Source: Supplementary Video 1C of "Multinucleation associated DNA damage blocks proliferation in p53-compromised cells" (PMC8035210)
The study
The authors disturb mitosis in human RPE1 cells with drugs, which gives daughter cells with nuclei of different shapes, and follow single cells to compare DNA damage signalling and cell cycle fate.

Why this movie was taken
It belongs to a set of three (1A-1C) comparing mitotic exit after different treatments. RPE1 cells express H2B-RFP (DNA) and 53BP1-GFP (a DNA damage response factor that can gather in foci). The set used DMSO or a CENP-E inhibitor (GSK923295) for 24 h, then washout; one well then received an Aurora B inhibitor (ZM447439). 1C is probably that well, but the available description is cut off. Four panels: two fluorescence channels on top, widefield lower left, merge lower right. The legend gives 53BP1-GFP top left and H2B-RFP top right, but the top-right signal is green in the merge, so these may be swapped. 40x objective; 27 frames, clock 00:00 to 13:00 (apparently h:min), about 30 min apart. Scale bar length not stated for the movie.

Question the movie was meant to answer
What do the nuclei look like after mitotic exit, and does the 53BP1-GFP signal in them change over time, and when?

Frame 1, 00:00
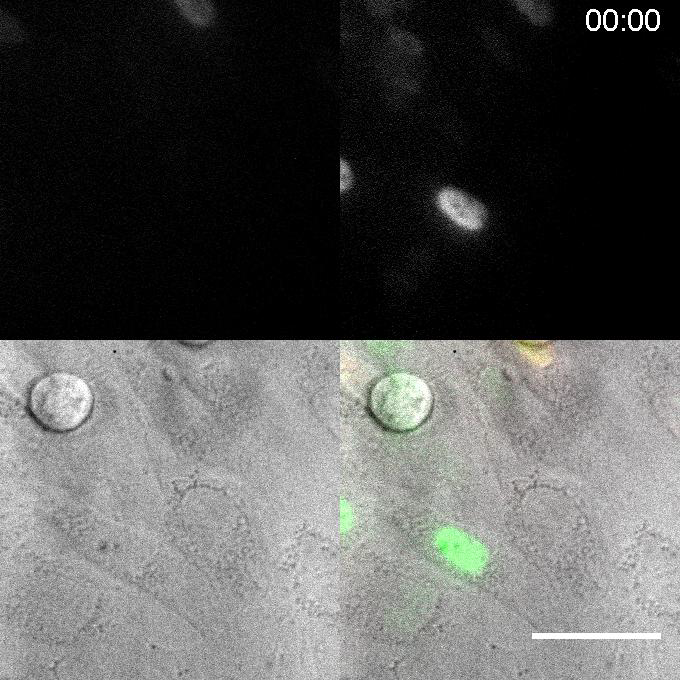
These are human RPE1 epithelial cells, each normally carrying one smooth oval nucleus and passing through mitosis in under an hour or so. CENP-E is the kinesin that carries chromosomes from the spindle poles to the equator. When it is inhibited, some chromosomes stay near the poles, and the spindle checkpoint holds the cell in mitosis. Aurora B supports that checkpoint, corrects attachments and is needed for cytokinesis, so inhibiting it, as was probably done here, should force exit without proper segregation. The envelope could then re-form around scattered chromosomes, and 53BP1 would report whether the resulting nuclei signal DNA damage.

One cell is now rounded up and refractile among flat neighbours, as expected of a mitotic cell, probably one still arrested. It has no discrete nucleus, only a weak haze in the top-right channel, the one shown with the GFP colour in the merge. That fits 53BP1-GFP dispersed after envelope breakdown, and supports the channels being swapped. Its chromosomes cannot be seen, so their alignment is unknown. A flat neighbour provides the interphase comparison: its single oval nucleus concentrates 53BP1, mottled but without distinct foci. Expression varies widely between cells, and clear H2B-RFP appears in only one or two nuclei at the edge, so brightness alone cannot be read as damage.

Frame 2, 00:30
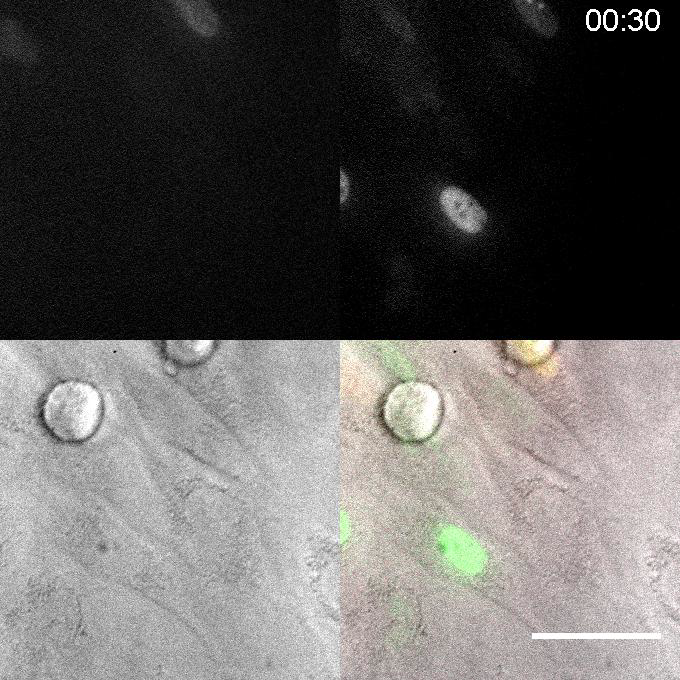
The rounded cell has not visibly left mitosis. It is still spherical and refractile after half an hour, with no cleavage furrow, flattening or discrete nucleus. If Aurora B is inhibited here, the checkpoint may already be weakening, but re-spreading and envelope re-formation would have to follow before exit showed. The cell has shifted while the interphase nucleus below it barely moved, which fits the weak adhesion of mitotic cells. A second rounded cell, with a small bleb-like bump, has come further into view at the field's edge. It is probably also mitotic, but a dying cell could look similar. The oval H2B-RFP nucleus overlapping it extends past its outline, so it probably lies in a flat cell underneath.

I should soften one earlier inference: the faint 53BP1 haze now extends beyond the rounded cell, so some may come from flat neighbours rather than from 53BP1 dispersed in mitosis. The bright interphase nucleus stays mottled, without distinct foci. The H2B-RFP oval, as it comes into view, already holds two compact 53BP1 foci, so some damage signalling is present before the rounded cell leaves mitosis.

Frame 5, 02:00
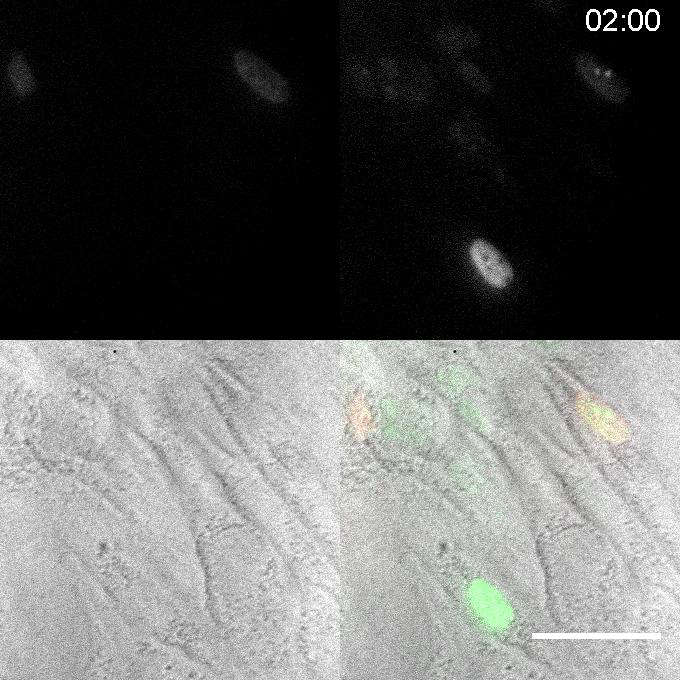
The rounded cell has now left mitosis, and apparently without dividing. It was still spherical at 01:00, had flattened by 01:30, and stayed spread at 02:00, with no furrow or separate daughters visible at these half-hour samples. That fits forced checkpoint exit with failed cytokinesis, as expected if Aurora B is inhibited, though a furrow that formed and regressed between frames could be missed. Inside its outline, weak 53BP1 gathers into two bright patches by 01:30 and several by 02:00 rather than one oval. Envelopes have probably re-formed around scattered chromosomes and are re-importing 53BP1, giving a lobed or multiple nucleus. These patches are too coarse to call damage foci, and H2B-RFP is undetectable here. A dim elongated nucleus just beyond the cell was already faintly present before the exit, so it belongs to a flat neighbour.

The second rounded cell flattened sooner, by 01:00, which favours mitosis over death, but its nucleus cannot be identified.

The H2B-RFP oval nucleus has stayed intact and keeps its two compact foci. They predate this exit, so they mark existing damage, and they further support the channel swap. A weaker H2B-RFP nucleus beside the exited cell carries a tiny 53BP1 point from about 01:00.

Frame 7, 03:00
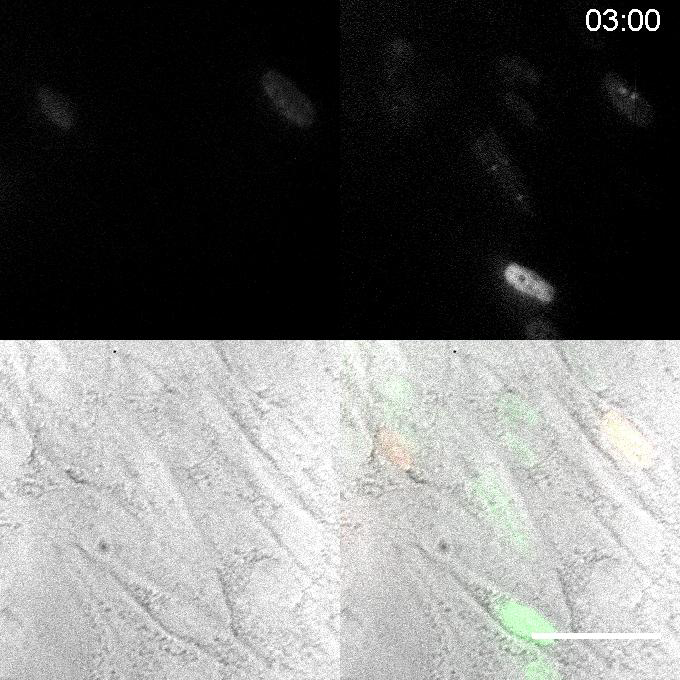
Discrete 53BP1 foci are now appearing in a flat neighbour rather than in the cell that left mitosis. This elongated nucleus, above the brightest one, was diffuse at 02:00, showed two faint points by 02:30, and they are clearer at 03:00. It already lay beside the mitotic cell before that cell flattened, so its recruitment does not follow the exit seen here, and the time since its own last division is unknown. Its diffuse 53BP1 sharpened in the same half hour, so a change in focal plane could have revealed older foci.

The exited cell's weak 53BP1 patches have spread apart, one lying alone and others overlapping the weakly H2B-RFP-positive neighbour, which makes tracing them probable rather than certain. In other work, 53BP1 is kept off broken chromatin during mitosis and can load there in the next G1 (PMC5751214), so this cell should become able to signal damage. It shows no clear focus, although its signal is weak enough to hide small ones.

Two other adjacent 53BP1 ovals persist, as in a binucleate or lobed cell, although two neighbouring cells could look the same. They lay outside the exited cell at 01:30, so they are not its products. The H2B-RFP-positive oval keeps its two older foci. The brightest nucleus has rotated and narrowed but gained no clear foci, so damage signalling is not general.

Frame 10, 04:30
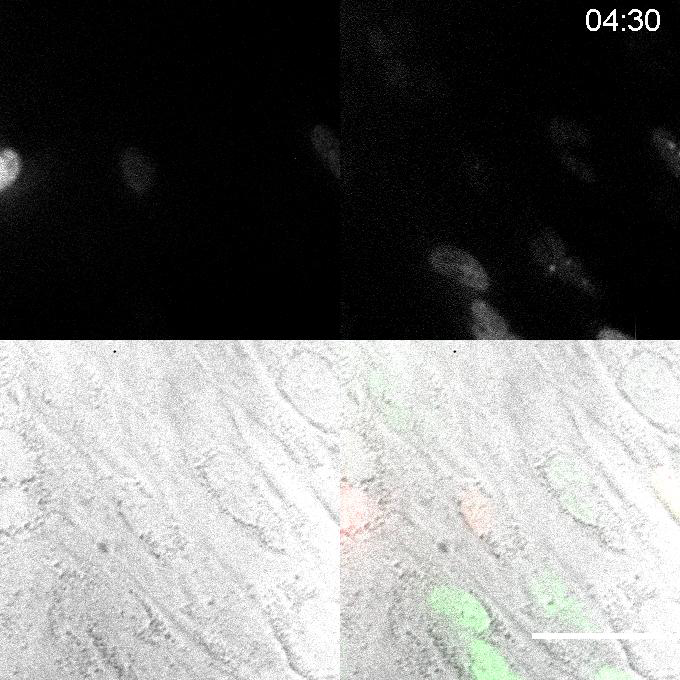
The 53BP1 foci that emerged near 02:30 in the elongated neighbour have persisted, making lasting damage signalling more likely than a brief flicker. The nucleus showed about three points at 03:30 and 04:00, and by 04:30 one dominates beside weaker ones. Its outline now looks lobed, with the brightest focus near the dim gap between lobes. Strained or unevenly packaged chromatin could be breaking there.

The exited cell's nucleus can be picked out again now that the H2B-RFP neighbour has moved off it: a chain of at least three dim lobes, with no clear focus about three hours after exit. Its 53BP1 is no stronger than just after exit, whereas ordinary daughters in the companion control movie fill with 53BP1 within half an hour. Poorly rebuilt envelopes may import slowly, although defocus could also dim it.

The two adjacent 53BP1 ovals appeared almost joined in a C shape at 03:30. One granule-rimmed clear zone now encloses both, so I now favour a single binucleate or lobed cell over two neighbours. It has no clear foci, so abnormal nuclear shape alone has not been enough to trigger visible recruitment here.

The cells are also migrating: most nuclei shift one way while a pair near the lower edge moves oppositely, which stage drift alone cannot explain. That pair may be neighbours or one binucleate cell.

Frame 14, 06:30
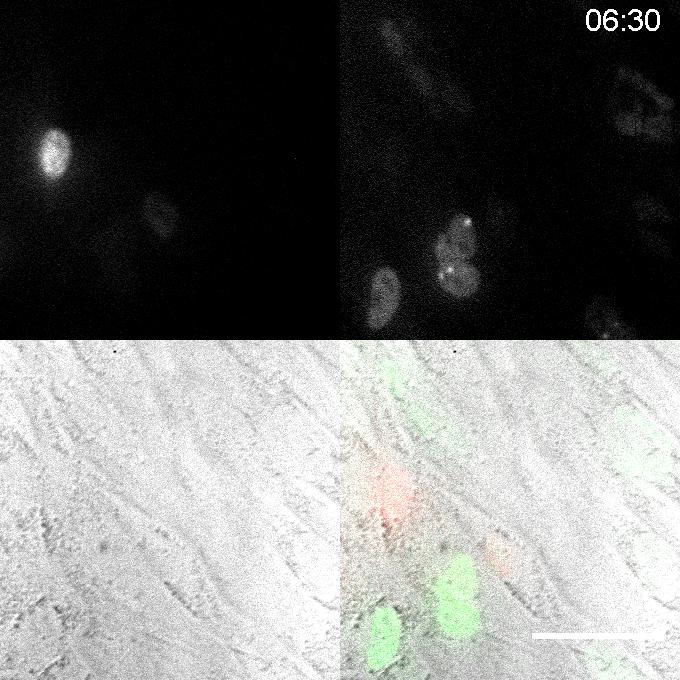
Lobed nuclei and lasting 53BP1 foci now coincide more convincingly in one cell. The nucleus at the lower edge has migrated into view and has about three closely packed lobes, as if an envelope had re-formed around unevenly spread chromosomes. At 05:00 it shows one focus at the constriction between lobes and none at its far tip. By 05:30 a close pair marks the constriction and a new focus marks the tip, and the tip signal roughly doubles by 06:30 while the pair stays steady. The tip is therefore probably recruiting 53BP1 as we watch, unless the nucleus tilted, whereas the constriction foci are of unknown age because the cell entered already lobed.

The smooth, bright neighbour gains no foci. As these two nuclei drift apart, I can correct my earlier doubt: they belong to separate cells.

The exited cell's chain of lobes is slowly regaining 53BP1, about twofold since 04:30, yet it has no distinct focus five hours after exit. A ring-like, multilobed nucleus entering nearby also lacks clear foci, as do the two dim ovals, so shape alone still does not predict recruitment. The elongated nucleus keeps its main focus while leaving the field, about four hours after foci emerged.

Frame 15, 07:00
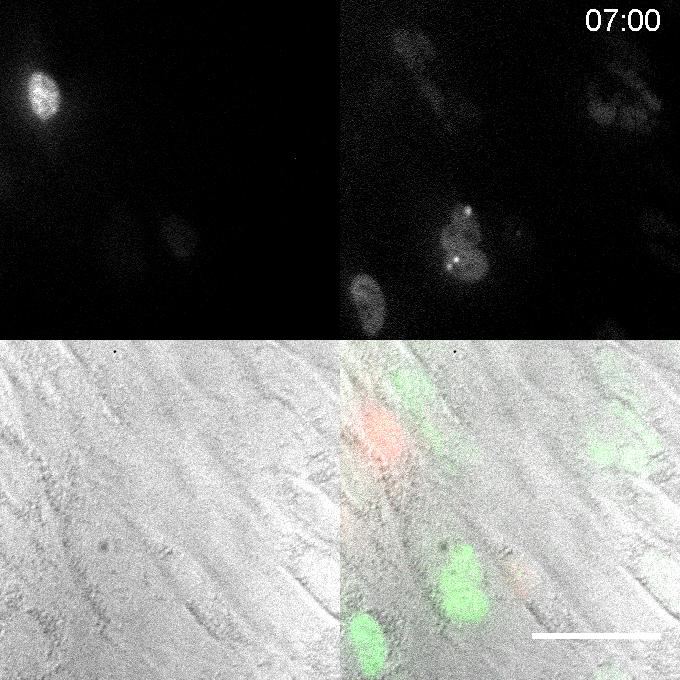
The lobed nucleus keeps signalling damage at the same places: one 53BP1 focus at its far tip and two at the constriction between lobes. These foci hold their positions as the nucleus moves, about an hour and a half after tip and constriction were both marked, so they probably sit on fixed chromatin sites still under repair rather than being passing clusters. Their number has not grown, but the tip focus is now about twice as strong as when it appeared, so that one site is still gathering 53BP1. The smooth neighbour is moving away, still without clear foci.

The exited cell's nucleus now reads as an upper lobe joined by a narrow arm to lower ones, as expected of chromatin enclosed where scattered chromosomes lay. Its 53BP1 is still diffuse about five and a half hours after exit. The ring-like nucleus shows several lobes around a dim centre, yet it also has no distinct foci. Its weak reporter could hide small ones.

The weak H2B-RFP nucleus still carries its tiny 53BP1 point, present since about 01:00, so this is a long-lived focus rather than new recruitment. The bright H2B-RFP nucleus moved about one nuclear length while others shifted much less, which fits active migration.

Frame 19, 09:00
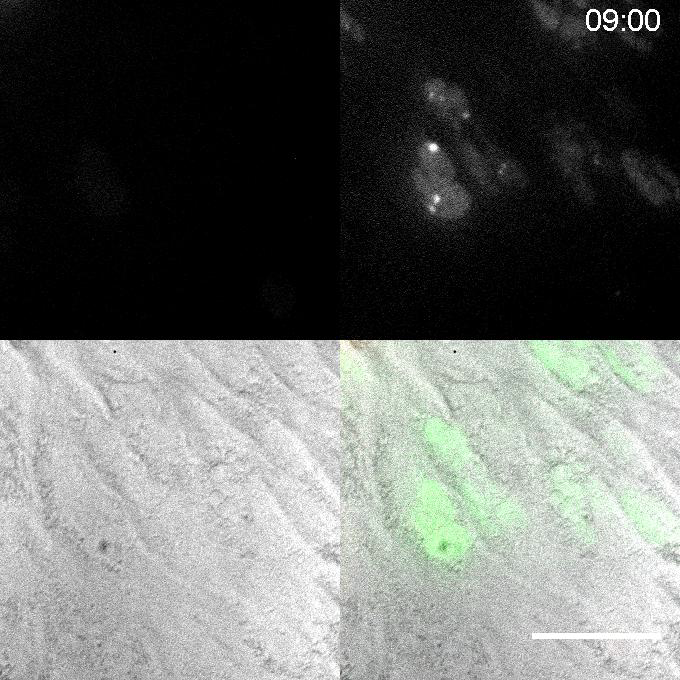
The cell that left mitosis is now signalling DNA damage. Its dim multilobed nucleus reached 08:00 with no clear focus, then foci appeared by 08:30, about seven hours after exit: in the upper lobe, at that lobe's edge, and as a close pair in the lower lobe. All persist at 09:00. The early trace passes an overlapping neighbour near 03:00, so the identity is probable rather than certain. Diffuse 53BP1 in this nucleus has risen about threefold since exit, through re-import, better focus or both. The foci nevertheless arrived in one step, while those of the nearby three-focus nucleus stayed sharp throughout, so new recruitment is likelier than refocusing. Damage inherited from mitosis is typically marked early in the next G1 (PMC5751214), so the delay hints at later breakage, perhaps from envelope rupture or replication stress.

A dim nucleus farther along, which entered about 07:30, also shows faint edge foci.

In the three-focus nucleus, the tip focus has grown steadily since 05:30, to over three times its first strength, while the constriction pair changes little. More 53BP1 is probably accumulating at that one site, as at a persistent or worsening lesion. The point in the weak H2B-RFP nucleus travels with it through 09:00. The ring-like nucleus is leaving the field without distinct foci.

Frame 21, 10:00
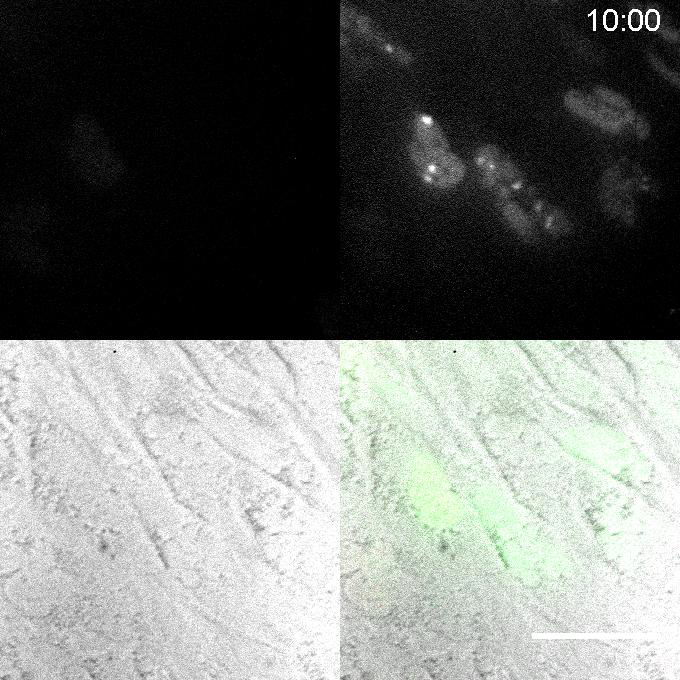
Damage signalling is building in the cell that left mitosis. Its multilobed nucleus has drawn closer together around a dim central gap. The foci seen at 09:00 persist, and a further one appears beside the gap by 09:30, making about six points by 10:00. This persistence argues against passing clusters and fits continuing recruitment to breaks. Diffuse 53BP1 rises again by about half, so re-import or improving focus may help reveal the weaker ones.

The three-focus nucleus keeps its foci in place, and its tip has stopped growing. It also carries weak H2B-RFP overlapping its 53BP1.

The dim nucleus farther along retains small edge foci. Above it lies another multilobed nucleus without clear foci. It entered from the edge by 08:30, while the ring-like nucleus was still leaving, so the two are different; it may be the earlier two-oval nucleus returning. An elongated nucleus entering near the three-focus cell carries one focus, of unknown age.

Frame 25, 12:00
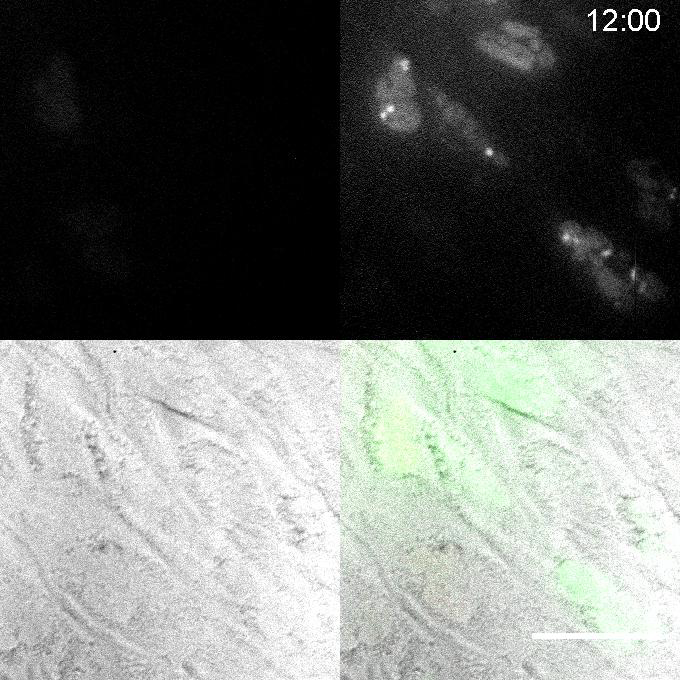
Damage signalling has settled into a stable state: the foci travel with their nuclei and few, if any, new ones form. The exited cell's multilobed nucleus moves as one unit, keeping its shape and dark central gap, while the three-focus cell moves the opposite way, which confirms a single nucleus or set of nuclei in one cell. Its four to six 53BP1 foci persist, several bordering the gap, probably at lasting lesions where chromatin domains are strained or unevenly packaged.

The three-focus nucleus turns, carrying its constriction pair with it. Its tip focus has been weakening since about 11:00 and is clearly dimmer by 12:00, while the pair stays steady, so 53BP1 is probably leaving that one site, though a tilted tip could look the same. The elongated nucleus slides past it with a single lasting focus near its leading end.

The multilobed upper nucleus stays free of clear foci despite readily visible 53BP1, strengthening the case that abnormal shape alone does not trigger recruitment. No cell here rounds up for mitosis, but about ten and a half hours after the observed exit is too early to infer arrest.

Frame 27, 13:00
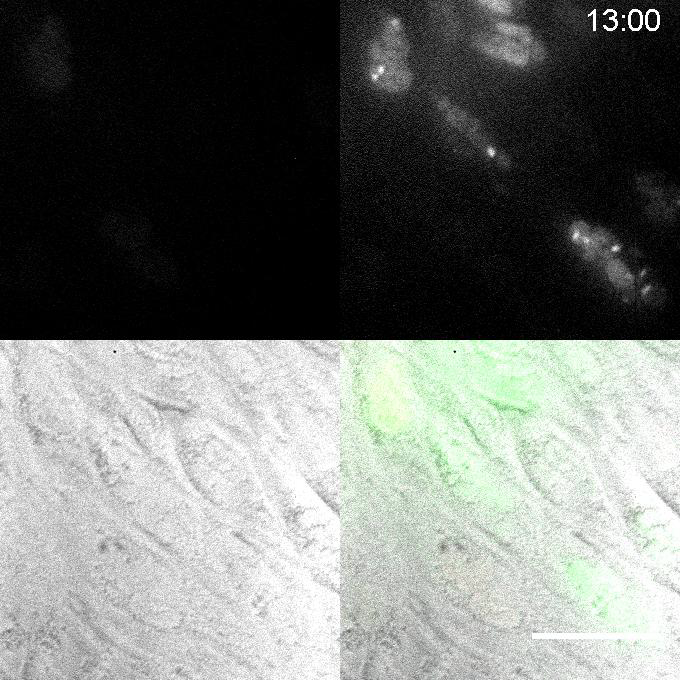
Damage signalling remains stably attached to particular nuclei through the last frame, with one site fading. The exited cell's multilobed nucleus keeps about five 53BP1 foci, four and a half hours after the first became visible. Two lie beside the dim gap before its far lobe, and the lower one, faint at 12:00, is clearer by 13:00. The lobes also look more sharply separated, so better focus may explain both changes.

In the three-focus nucleus, the constriction pair stays bright while the tip focus has dropped to less than half its earlier peak. A decline drawn out over about two hours suggests local repair or loss of 53BP1, though a tilted tip could contribute. The elongated nucleus keeps its single focus, and the multilobed upper nucleus still shows none.

Abnormal nuclei therefore differ in damage signalling, and foci can last for hours. No tracked cell re-enters mitosis. The study's title links multinucleation-associated damage to blocked proliferation, but about eleven and a half hours after exit, these cells could simply still be in interphase.

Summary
In RPE1 cells, the spindle checkpoint delays mitotic exit until chromosomes attach, and Aurora B helps sustain it and complete division. Blocking Aurora B, as was probably done here, should force exit with chromosomes poorly segregated. A rounded, presumably mitotic cell stayed spherical to 01:00 and flattened by 01:30 without a visible furrow, although one could have formed and regressed between frames. Weak 53BP1 then gathered in several patches inside it, as in a lobed or multiple nucleus. This nucleus can probably be followed to the end. It regained 53BP1 slowly, showed no clear focus up to 08:00, gained several by 08:30, about seven hours after exit, and kept about five to 13:00. Other nuclei signalled on their own schedules: an H2B-RFP oval already had two foci at 00:30, a flat neighbour showed foci from 02:30, and a lobed nucleus that migrated in kept a pair at its constriction from 05:30 to 13:00. Smooth bright nuclei and some abnormal ones lacked clear foci. No tracked cell visibly re-entered mitosis.

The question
The movie largely answers it. After exit the nucleus is multilobed, with parts around a dim gap, and its 53BP1 changes from diffuse to focal between 08:00 and 08:30. The companion movies agree: ordinary daughters in 1A concentrate 53BP1 within half an hour without gaining obvious foci, while a misshapen nucleus after exit in 1B gains foci only around 09:30. Two limits remain. The trace passes an overlapping neighbour near 03:00, so the link to the exit is probable. Diffuse 53BP1 also rose several-fold, so focus or re-import may have helped reveal foci, although neighbouring foci were sharp before and after. H2B-RFP is too weak in most nuclei to confirm chromatin shape. In 1B the same panel position marks mitotic chromosomes, which supports 53BP1 being the top-right channel here. The drug treatment is inferred, so cause cannot be assigned from this movie alone.

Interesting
First, foci appeared about seven hours after exit, although 53BP1 can load on inherited damage early in G1 (PMC5751214). This hints at damage arising later, through envelope rupture or replication. I am moderately sure of the delay, unsure of the cause. Tracking from mitosis with γH2AX staining, a PCNA reporter and an envelope-rupture reporter would test it.

Second, foci cluster at one lobed nucleus's constriction (05:30 to 13:00) and beside the exited nucleus's gap (09:30 to 13:00), yet another multilobed nucleus stays without clear foci despite visible 53BP1. Chromatin at bends may be strained, but shape seems to need a second trigger. Z-stacks with lamin would help.

Third, one tip focus appeared by 05:30, grew more than threefold by 09:00 and fell to less than half its peak by 13:00, while the constriction pair stayed steady. Lesions in one nucleus may be repaired at different rates. I am fairly unsure, because the nucleus turned and the peak was saturated. Frequent three-dimensional imaging, with and without inhibitors of DNA repair, could separate repair from tilt.

